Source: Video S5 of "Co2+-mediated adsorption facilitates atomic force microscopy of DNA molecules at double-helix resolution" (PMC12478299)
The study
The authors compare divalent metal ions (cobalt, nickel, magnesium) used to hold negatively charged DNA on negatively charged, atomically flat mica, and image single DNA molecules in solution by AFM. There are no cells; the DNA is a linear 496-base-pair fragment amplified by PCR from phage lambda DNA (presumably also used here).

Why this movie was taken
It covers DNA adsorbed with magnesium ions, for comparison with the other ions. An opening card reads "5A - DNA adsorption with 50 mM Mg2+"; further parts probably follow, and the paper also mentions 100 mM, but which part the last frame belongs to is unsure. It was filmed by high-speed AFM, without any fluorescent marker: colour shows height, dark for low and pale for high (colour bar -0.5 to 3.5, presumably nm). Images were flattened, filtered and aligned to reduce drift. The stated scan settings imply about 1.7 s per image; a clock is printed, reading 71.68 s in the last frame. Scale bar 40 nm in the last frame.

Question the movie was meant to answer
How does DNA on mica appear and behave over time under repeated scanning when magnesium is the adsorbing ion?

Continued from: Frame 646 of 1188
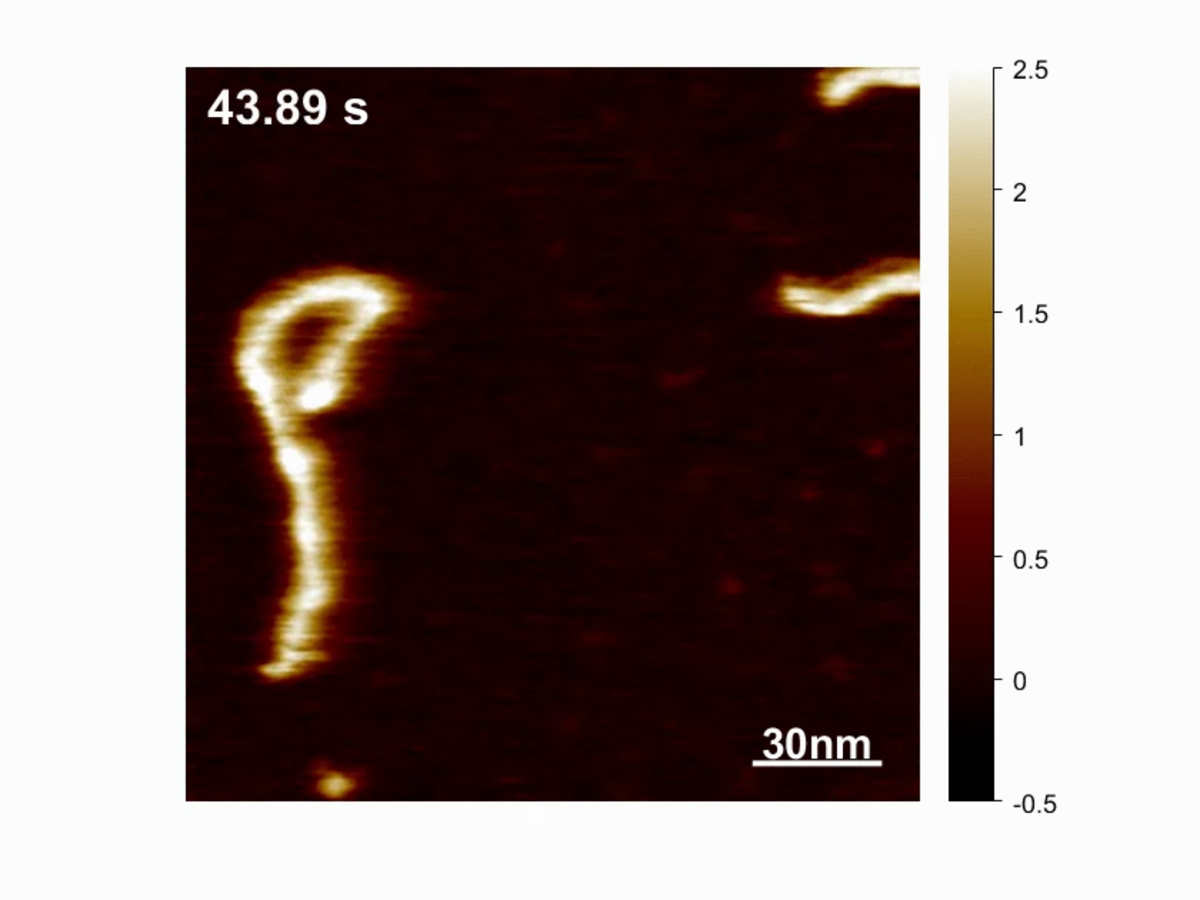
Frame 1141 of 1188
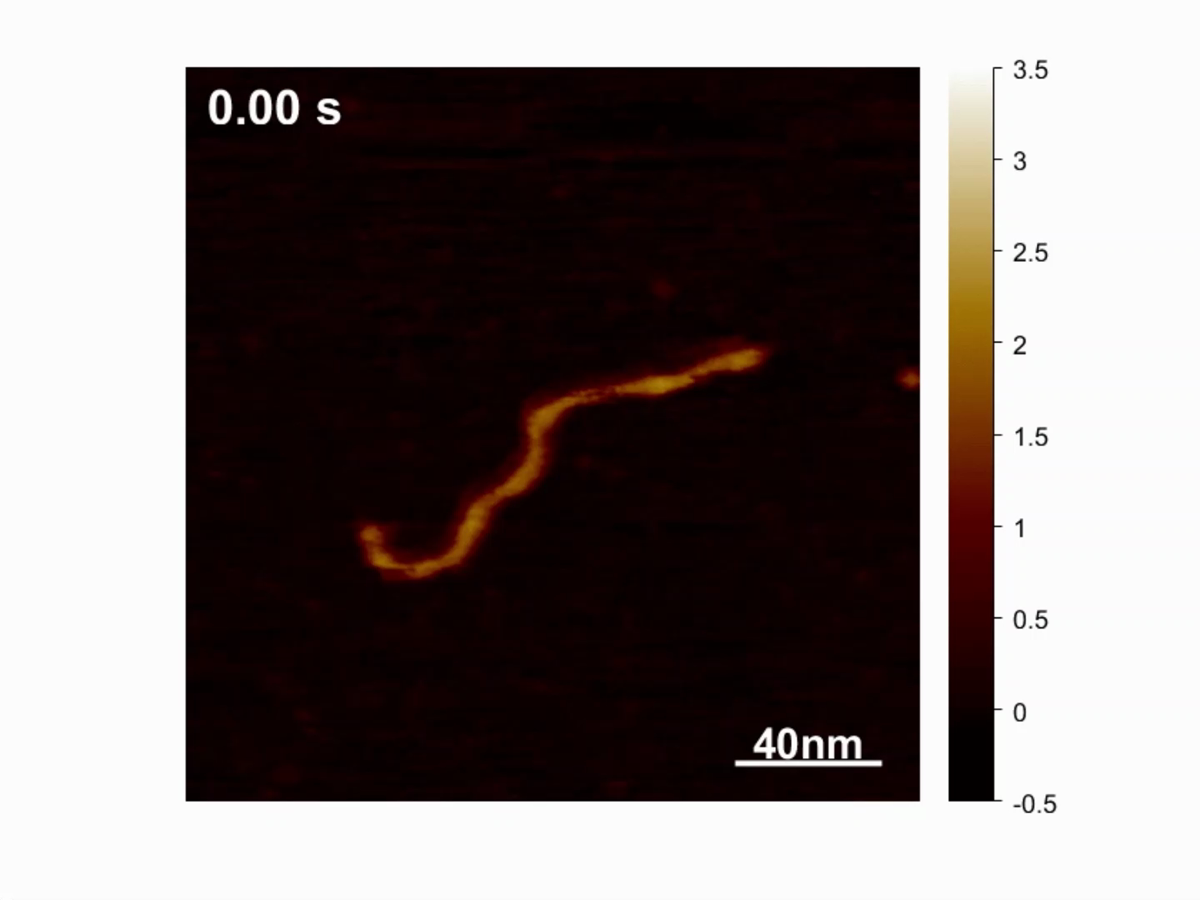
The DNA's curl, closed throughout 5C, comes open in part 5D, again at 100 mM Mg2+. The same pair is probably back in a wider view, since the curl and the reference particle have the same spacing, about 122 nm. Images are now 0.51 s apart. The curl stays closed to 9.73 s, frays at 10.24-10.75 s, throws its end outward at 11.26 s and is recaptured as a looser curl. It opens again between 16.90 and 17.41 s and does not close again by 33.28 s; its freed arm, about 40 nm, switches between a few directions, alternately traced and streaked. The tight bend was therefore held by breakable contacts, and its stored strain would help it spring open. Faster scanning may also push harder. The neighbour, about 135-140 nm, keeps its C-shaped middle while its ends flutter.

Part 5E, still 100 mM, opens on one uncrossed duplex traced unbroken between two free ends, just under 2 nm high. Its ends lie about 118 nm apart along roughly 140 nm, near the average for DNA equilibrated in two dimensions; abrupt trapping would give nearer 80 nm. Weak binding is expected to allow such equilibration (PMC2768466), but one molecule cannot decide it. Its hooked end, about 12 nm in radius, would cost only around 4-5 kT.

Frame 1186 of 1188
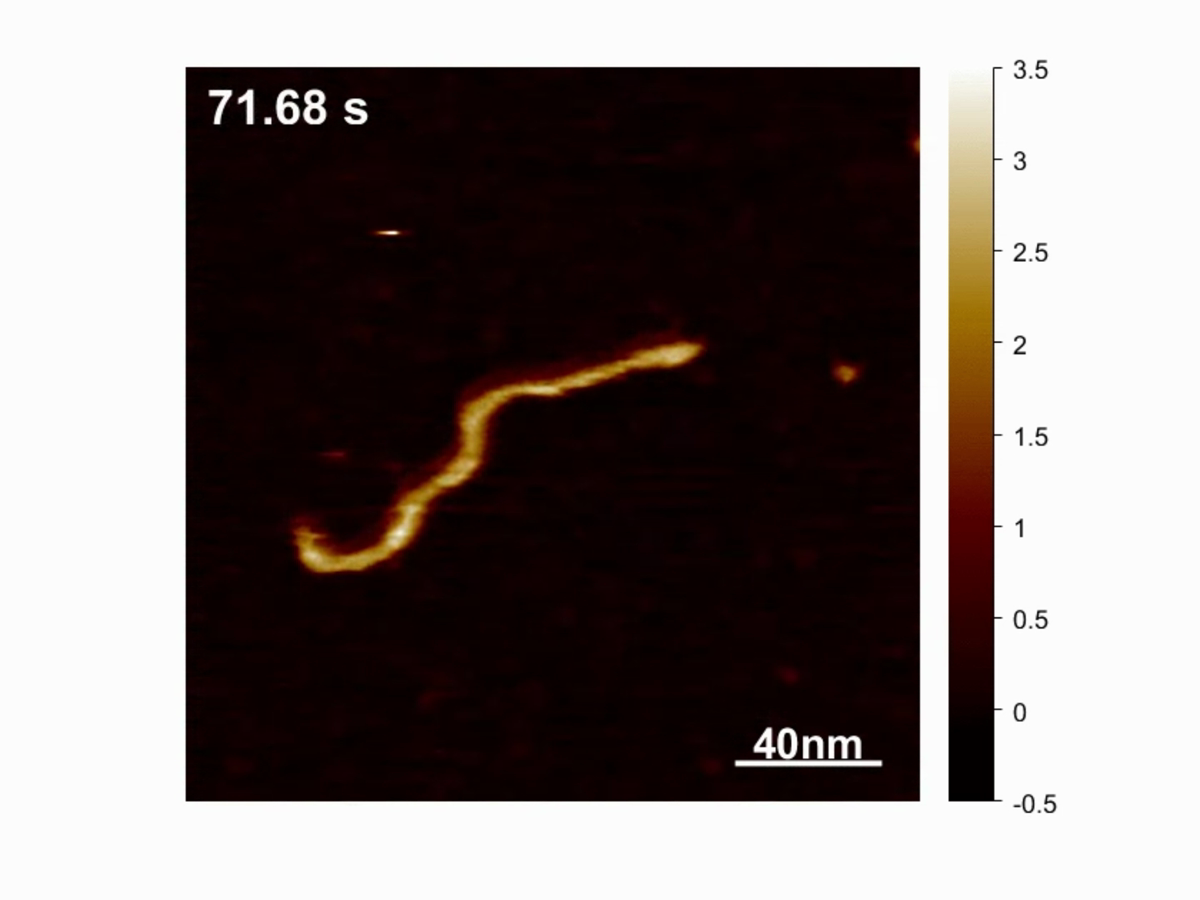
The Mg2+ contacts in this last recording, 5E at 100 mM, keep one whole duplex on the mica in nearly the same shape for 71.68 s, although parts of it still let go briefly. Its sideways shift of about 17 nm matches the particle beside it, so that is drift. The straight end and the central bend stay within a nanometre or two of their places relative to that particle. The arm between them bows sideways repeatedly: by 4-5 nm at 15 s, by about 7 nm at 35.84 and 40.96 s, streaked near the bend, and is nearly back by 46 s, as if inner contacts broke and re-formed while both anchors held.

The hooked end is the loosest part: it has swung open by 5 s, frays at 10.24 s, is most open around 15-25 s, hooks again at 35.84 s, opens once more and is partly hooked at 71.68 s. That supports reversible release and rebinding.

Because the backbone hardly rearranges here, its relaxed shape probably formed before most contacts did. The hold looks firmer than in 5C and 5D although the stated ion and concentration are the same, so local contacts or tip force probably matter too. Height changes along the entire molecule are probably an imaging effect.

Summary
Mg2+ ions between the DNA backbone and the mica, both negatively charged, hold each duplex through many weak contacts that break and re-form, so one molecule can be fixed at some points and loose at others. At 50 mM (5A, 0-71.68 s), a knotted DNA kept its knot while its free arm swung, opened its hook and curved again. In 5B (5.12-122.90 s), simple duplexes did likewise: one pivoted about an end held within about 2-3 nm, its curved crown lasting to 61 s, gone by 67 s and followed by new bends. At 100 mM (5C, 1.22-43.89 s), a curl stayed closed while the stem beyond it bent and its end repeatedly broke into streaks and rebound, within seconds. In 5D (1.02-33.28 s), probably the same molecule, the curl opened briefly at about 11 s, closed loosely, then opened after 16.90 s and did not close again. In 5E (100 mM, to 76.80 s), a duplex kept almost its whole shape; its hooked end opened by 5 s and re-formed by 35.84 s. Thermal motion probably drives these changes; tip pushing remains possible.

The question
The movie answers this partly. Mg2+ keeps DNA on mica as single, mostly intact duplexes about 2-3 nm high, but they stay mobile: traced stretches alternate with streaks, and segments release and rebind over seconds. Frames 151-173 and 325-387 show this at 50 mM, and frames 539-645 and 799-989 at 100 mM, where ends flicker even in images 0.51 s apart. Frames 1141-1187 show the steadiest molecule. The hold looks firmer at higher Mg2+, but few molecules, different fields of view and image intervals from 0.51 to 10.24 s prevent a firm conclusion, and molecules at 100 mM differ widely among themselves. Cobalt and nickel are not shown, so this movie alone cannot rank the ions, nor separate tip force from thermal motion.

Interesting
First, ends release most often, yet inner stretches also open while points on either side hold (5C stem, 21.94-40.23 s; 5E arm, 15.36 and 35.84-40.96 s). DNA may therefore move by exchanging local contacts. Confidence is moderate. Tracking many molecules at several tip forces and scan speeds would separate this from pushing.

Second, the curl persisted through 5C despite a tight bend costing roughly 10 kT, yet in 5D it loosened, was recaptured and then opened, its freed arm of about 40 nm switching between directions. This fits several shared contacts failing together, with bending strain helping, better than a permanently closed loop or kink. Confidence in the opening is high; that it is the same molecule is likely, from the matching spacing to the particle and neighbour; the cause is uncertain because 5D was imaged faster. Opening times from many curls at different tip forces would test this.

Third, three well-traced molecules (both in 5D and the one in 5E) measure roughly 135-145 nm, against 170 nm expected. Smoothed bends, a shortened helix or a different fragment could explain it. Confidence is low. Calibrated imaging of fragments of several known lengths would distinguish a constant loss from a shorter rise per base pair.

